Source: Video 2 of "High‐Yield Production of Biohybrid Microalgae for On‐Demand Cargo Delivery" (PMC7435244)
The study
The authors coat the single-celled, biflagellate green alga Chlamydomonas reinhardtii (about 10 µm across, wild-type strain CC-125 mt+) with the biopolymer chitosan and chitosan-coated iron oxide nanoparticles, and test coating, swimming, steering by light and drug delivery.

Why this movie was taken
It belongs to the 2D swimming analysis, in which bare and coated algae are filmed in separate movies. According to the file order, this one shows coated (biohybrid) algae in TAP medium; the frames carry no treatment label, and similar movies of uncoated algae exist. Coating involved a 5 min incubation and gentle centrifugation. Swimming was recorded in microfluidic channels 350 µm high and 2 mm wide, treated to prevent cells sticking. Single greyscale panel with a black border; no fluorescence is shown, so the coating itself is not reported here. The movie is labelled "Real time"; no clock is printed and the frame interval is not stated. Scale bar 100 µm.

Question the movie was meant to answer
How do the coated algae behave in the medium; do they move, and if so how fast and along what kind of paths?

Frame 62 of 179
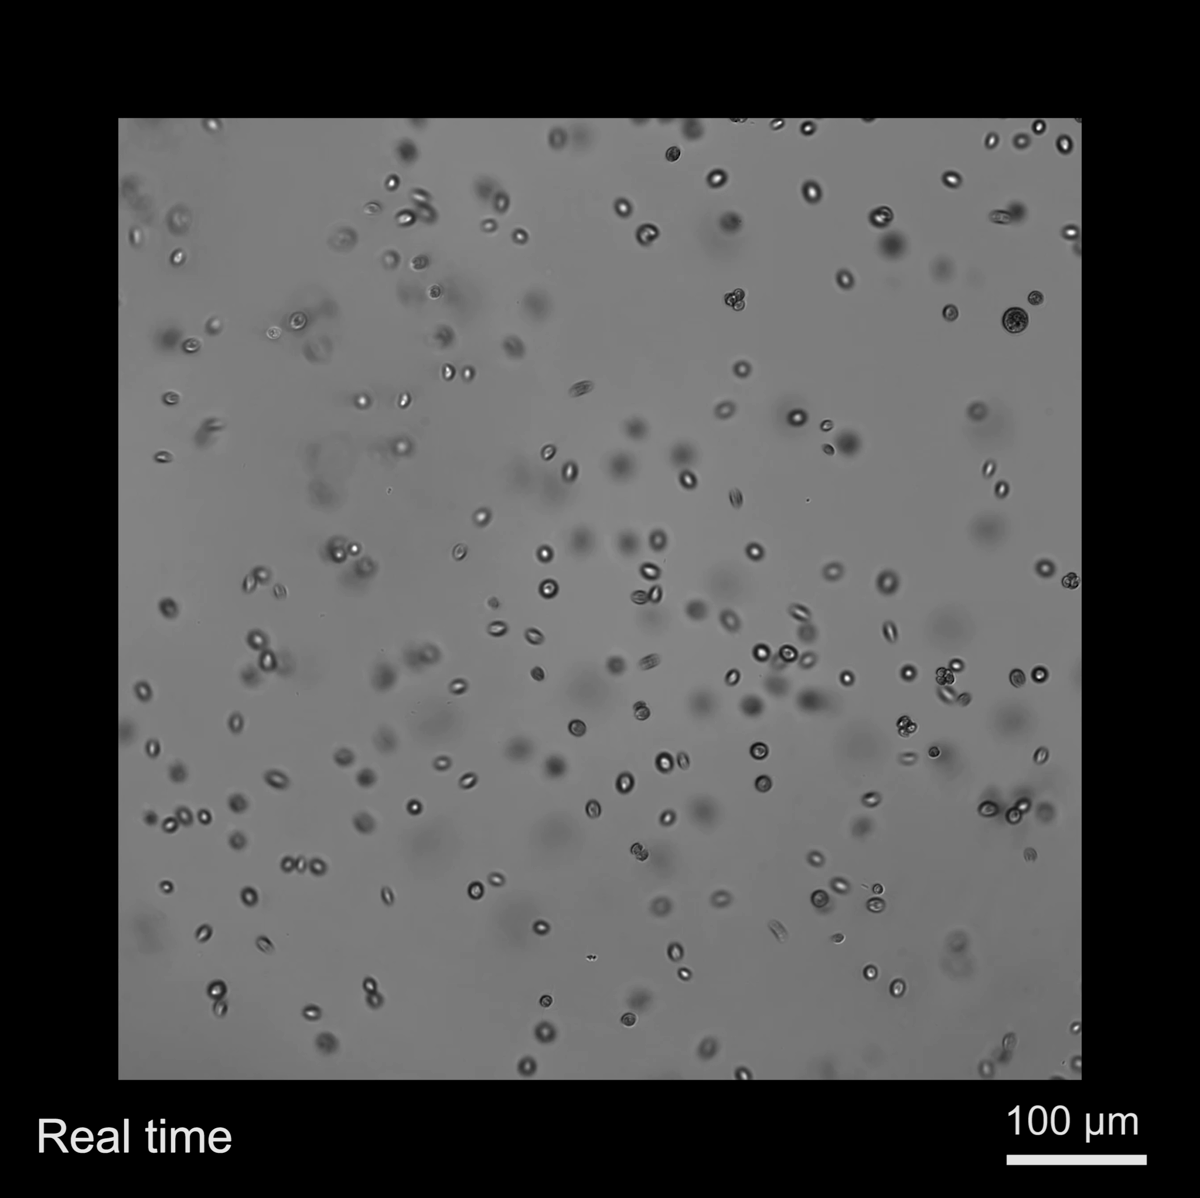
Each cell here is a *Chlamydomonas reinhardtii*, a walled, photosynthetic alga that normally pulls itself forward with two anterior flagella. In earlier work on uncoated cells, they beat in a breaststroke at roughly 50 Hz and drive the cell at about 100-200 µm/s [PMC3973360], while the body rolls at 1-2 Hz so that its eyespot scans for light and its path becomes a helix [PMC7617974]. The movie's title card names these as biohybrid, that is coated, algae in TAP medium. Chitosan is positively charged and probably holds to the negatively charged cell surface, although no coat is visible here. The test is whether cells carrying it still swim, since a coat could add drag, hinder the flagella or glue cells together.

The population is mostly dispersed single cells, round or oval depending on how each is oriented, and spread through the channel's depth, as the many defocused cells show. A few cells are drawn out into streaked, repeated outlines, which suggests they moved during the exposure, so some are probably swimming already; drift cannot be excluded from one frame. Several tight groups of about four cells could be daughters not yet released from the mother wall, or cells stuck by chitosan. One round cell about twice the usual width is probably a large mother cell near division. Flagella are not clearly resolved, so motility must be judged from displacement.

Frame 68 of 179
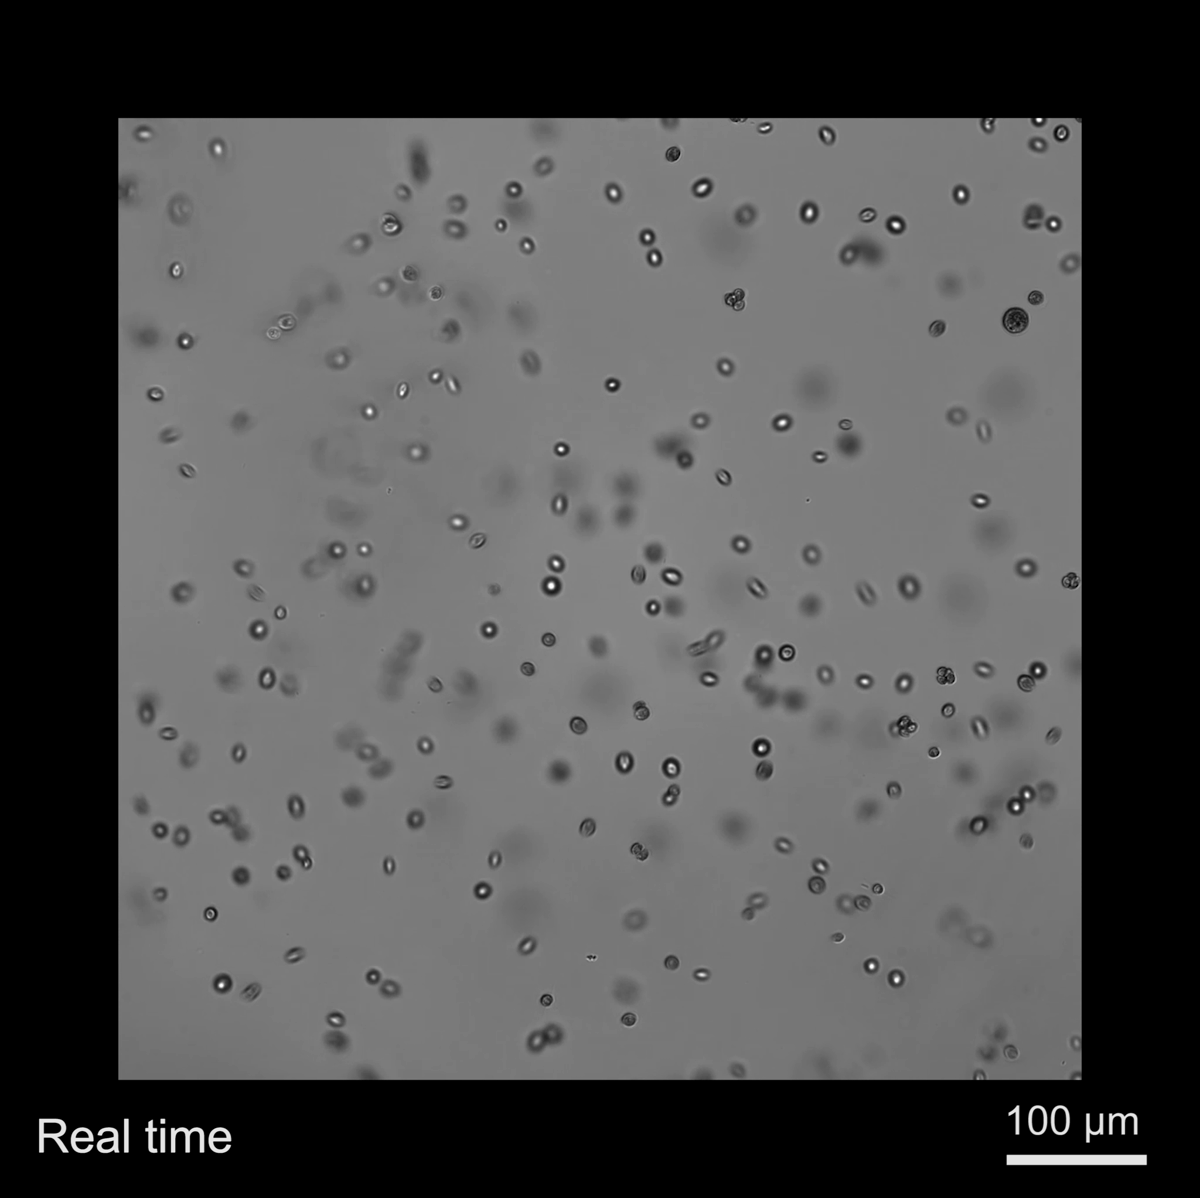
The free cells are swimming, which settles the earlier doubt about drift. Neighbours travel in different directions past groups of cells that do not move, so a shared current cannot explain their displacement. The fastest cover roughly 35 µm over these six frame steps, more than three body lengths, while others cover 10-25 µm. Several advance nearly straight along their long axis, as expected if two working flagella pull from the anterior pole, though the beat itself is not resolved. Some cells change focus as they go, so part of their travel is through the channel's depth and is missed by a 2D track.

Since these are the coated algae, the preparation has not disabled propulsion; whether it slows them needs the frame interval and the uncoated controls.

The tight groups of four and the large cell stay in place. That fits daughters still inside the mother wall and a dividing cell, since *Chlamydomonas* is known to lose its flagella before mitosis [PMC5068960], but adhesion or settling remains possible.

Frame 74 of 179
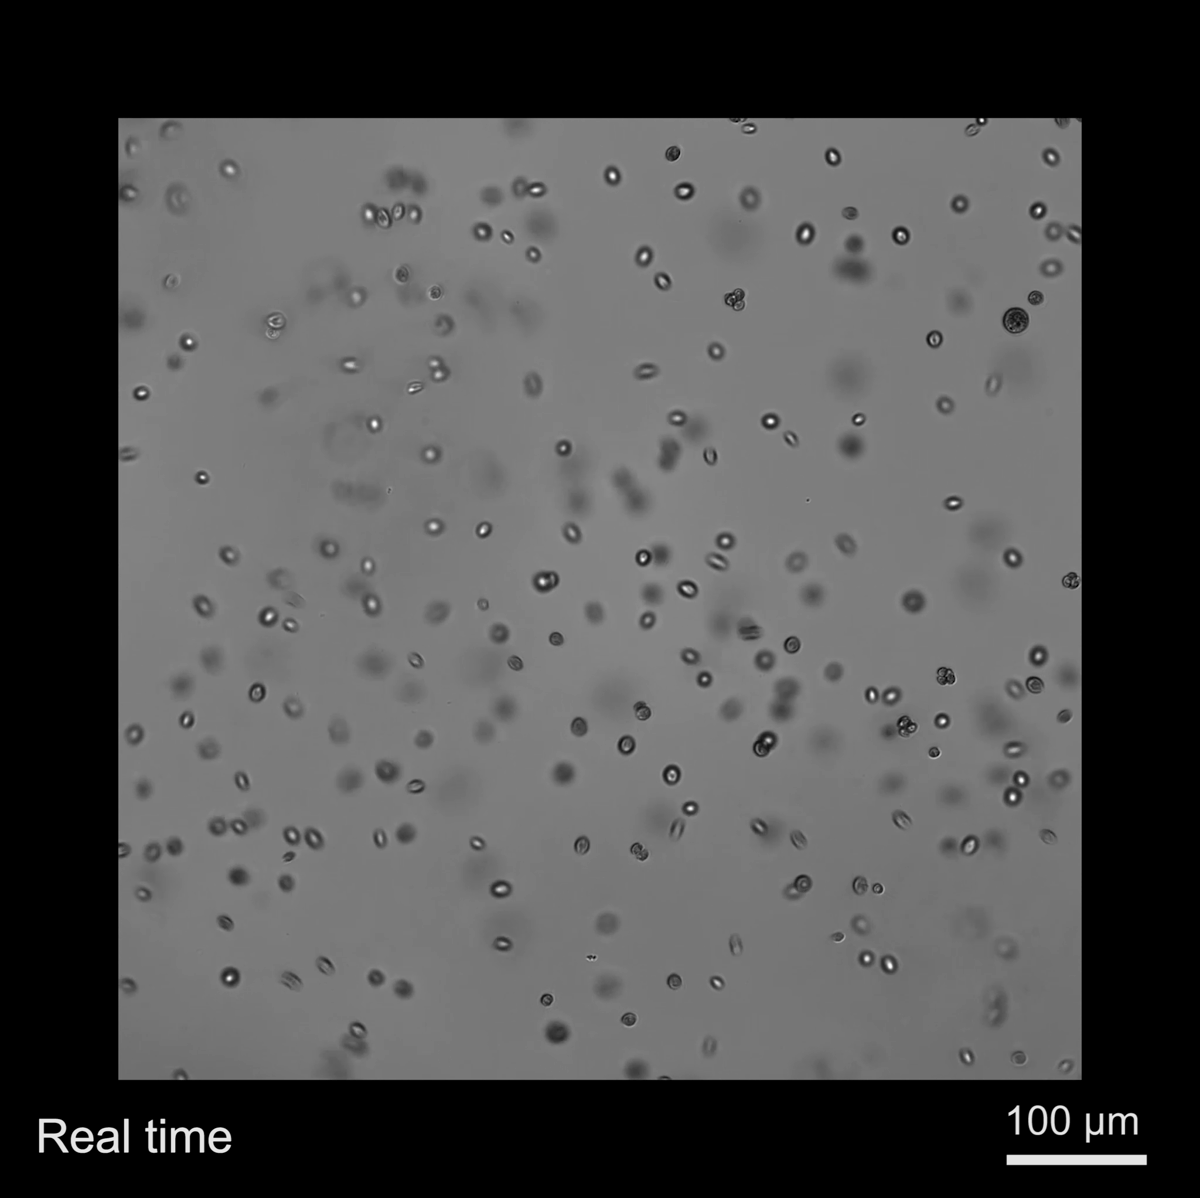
The swimmers keep moving independently, and meeting does not glue them together. Two cells that overlapped at the centre of the field passed each other in opposite directions and ended about 45 µm apart, one covering nearly 40 µm. Another touching pair lower down also parted. Some passes may be at different depths, so they do not fully test chitosan's stickiness.

Fast cells again advance nearly straight along their long axis while others cover only 10-20 µm, and there is no common heading that would suggest phototaxis. Slow tracks may partly be cells swimming through the depth. All cells hold still between frames 68 and 69, and again between 71 and 72, because every third frame repeats an image, so counting frame steps would underestimate speed.

Several single round cells also stay put, as sharply focused as the groups of four. Sharing that plane, they have probably settled on a channel surface, perhaps without working flagella. The authors' movie of bare algae holds many such still cells, so the coating need not be the cause.

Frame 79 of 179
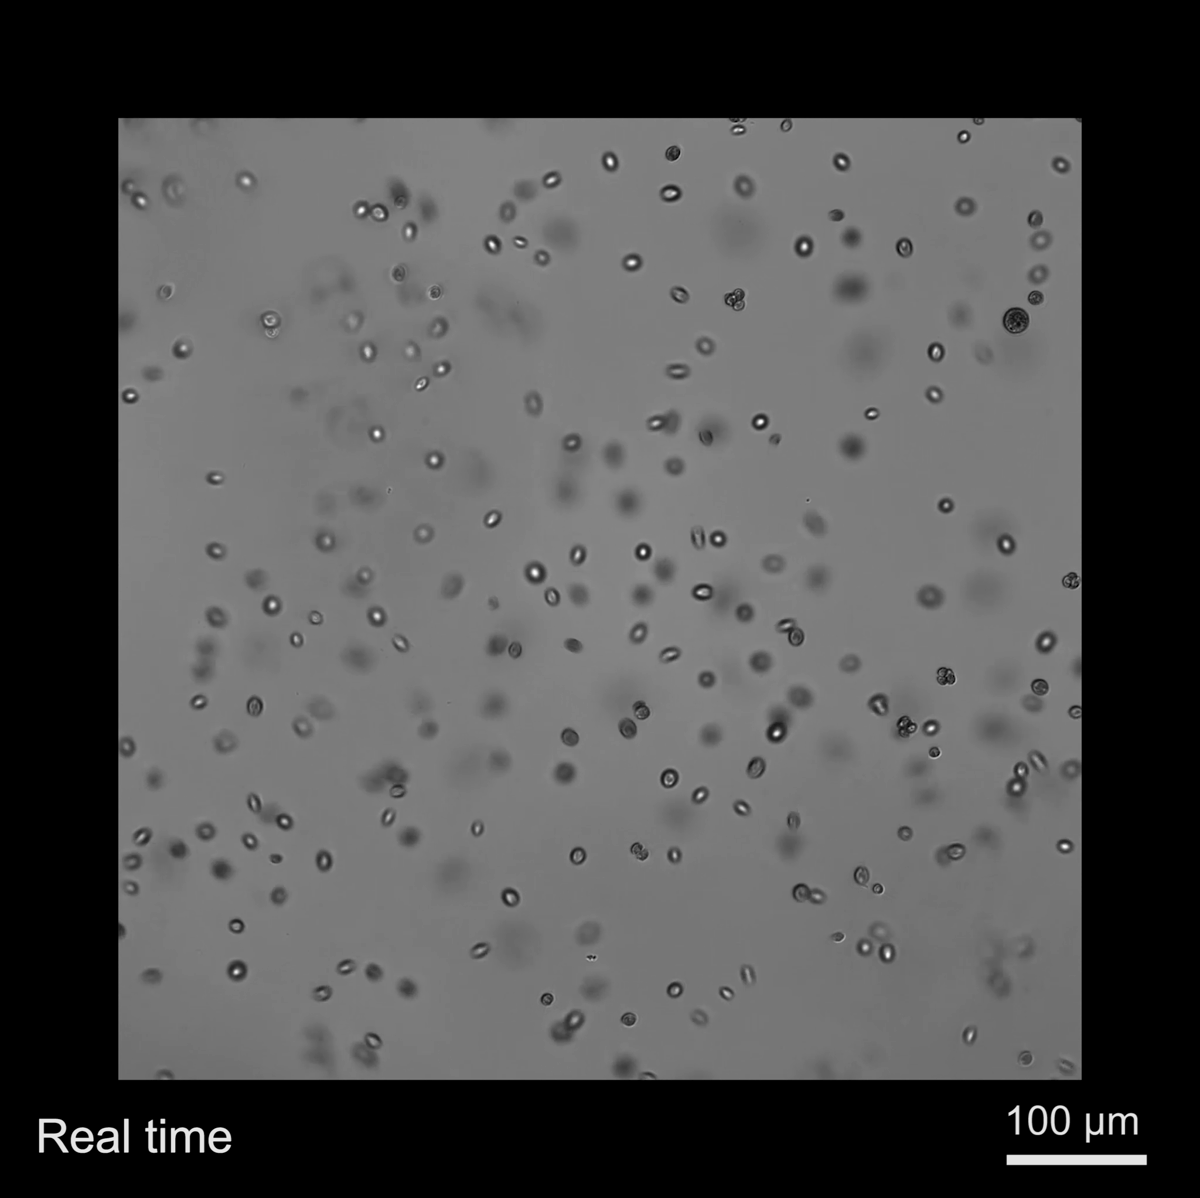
The swimmers keep a steady pace, as expected from continuous flagellar beating, and some now show that they can turn. One cell in the upper middle holds its heading and advances about 24 µm along its long axis, in equal steps of about 8 µm each time the image renews; frames 77 and 78 are the same image. Nearby, another bends its path over roughly 22 µm, its long axis swinging round with its travel. Unequal pulling by the two flagella or one arc of the helix could do this; a few steps cannot separate them.

Encounters still end in parting: two overlapping pairs separate to about 20 and 30 µm. Another pair has just closed from 14 µm to overlap, and whether they stick or cross at different depths is still open.

The groups of four and the large cell remain in place. Some round, bright-centred cells shift only 4-7 µm, perhaps because they swim end-on through the depth.

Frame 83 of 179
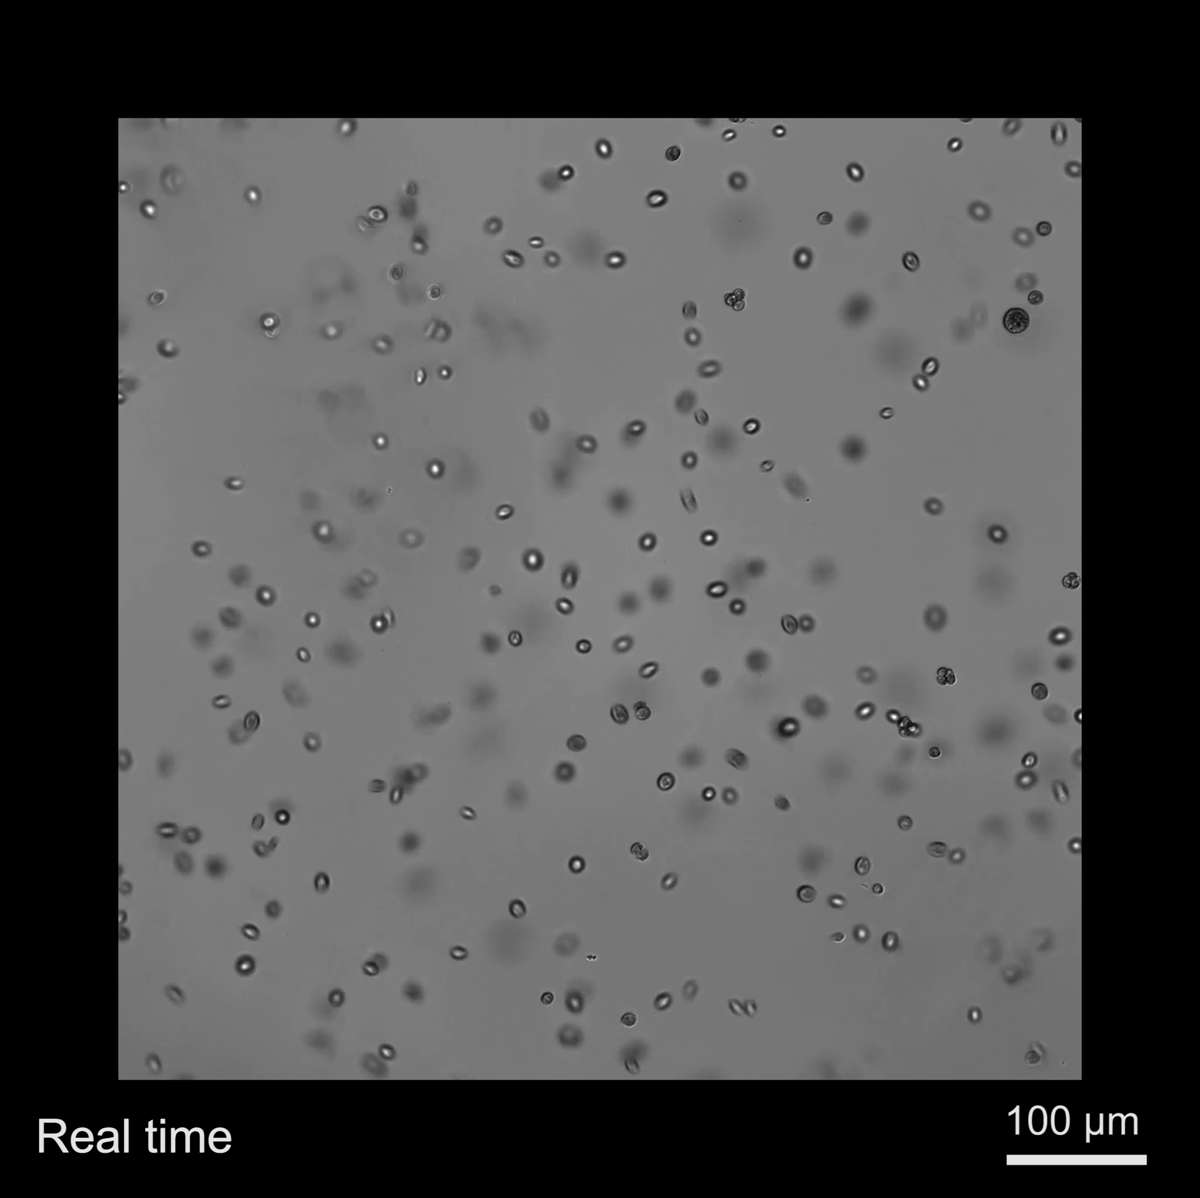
Propulsion continues, and each encounter that can be followed here still ends with the cells coming apart. Two pairs that overlapped at the last note, both beside the tight groups of four, have opened to about 12 and 21 µm between centres. So the open question of sticking leans toward crossing, probably because the cells pass at different depths or because any chitosan bond is too weak to hold against flagellar pull.

The next test has begun: two swimmers from opposite sides have each moved 12-14 µm to the edge of one immobile group of four. Whether they attach or continue past is not yet visible.

Fast cells keep their heading, one covering about 27 µm and another about 23 µm along the long axis. Because frames 80 and 81 are the same image, this took only three visible steps, 8-9 µm each, matching the earlier pace. A third cell swings its axis upright while advancing about 13 µm. The groups of four and the large cell stay put.

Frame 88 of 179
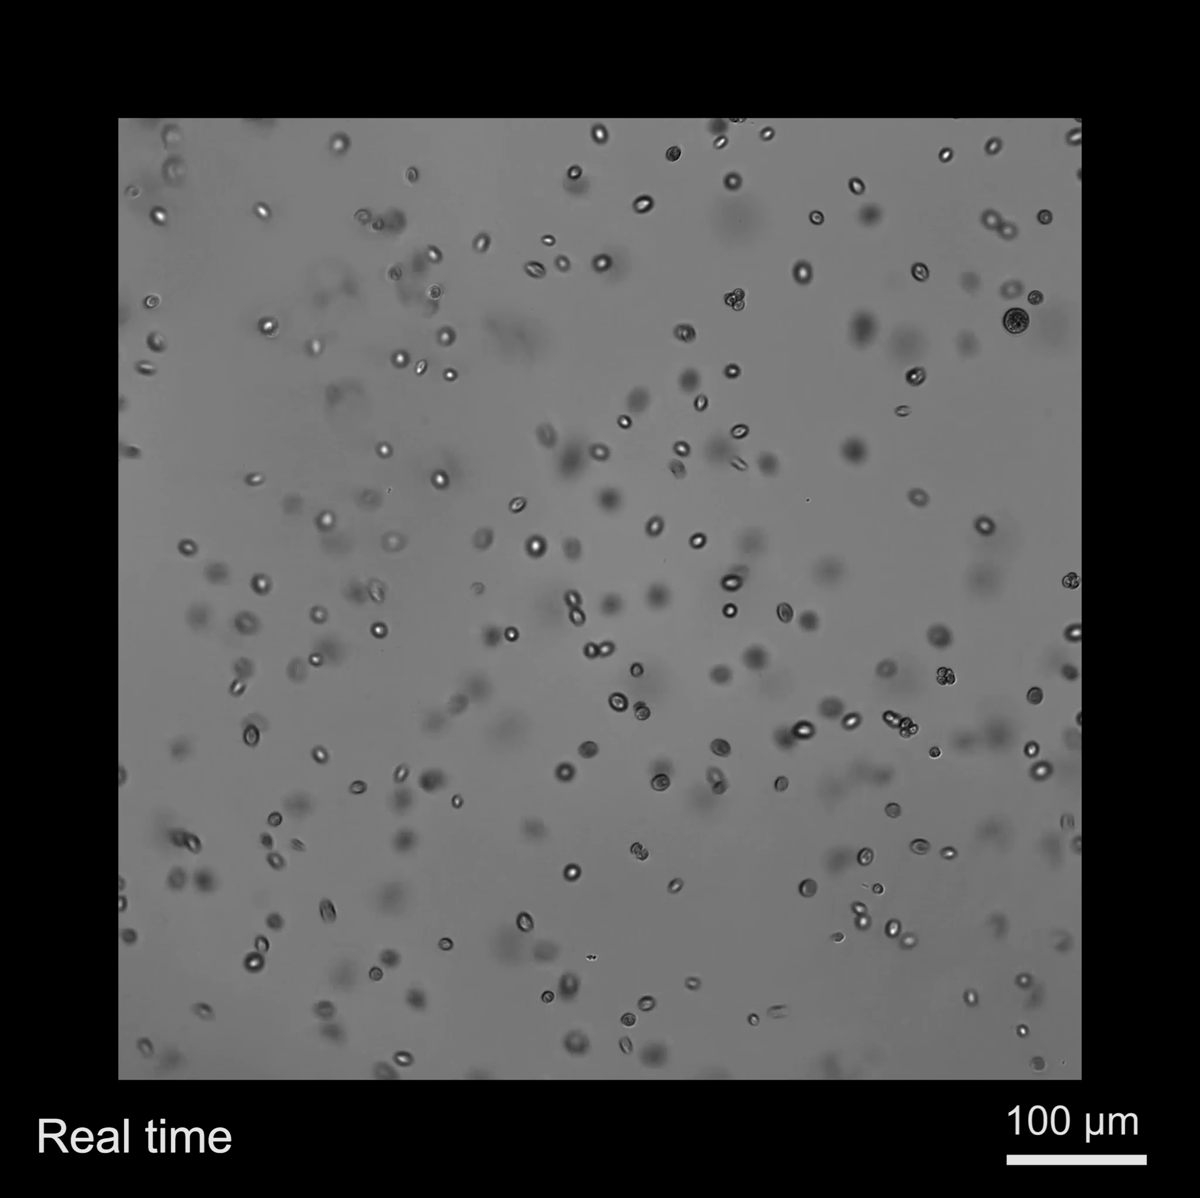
The cells keep swimming, and two of them show how steering in three dimensions shapes a flat track. One cell right of centre travels about 20 µm in near-equal steps of 6-8 µm, its long axis swinging with a gently curved path. This suggests uneven pull by the flagella or part of the rolling helix. Another, higher up, covers about 16 µm while its outline changes from oval to small and round and its steps shorten, so it probably tilts into the channel's depth rather than beating more slowly. Some slow tracks may have the same cause.

New encounters form: two pairs close from roughly 14-20 µm to overlap, and two others from 22-28 µm to near contact, while one older pair opens from 11 to 18 µm. The swimmers at the group of four have not clearly left. Two bright cells now lie on one side and none clearly on the other, so one may have crossed over, but attachment remains possible.

The groups of four and the large cell stay put.

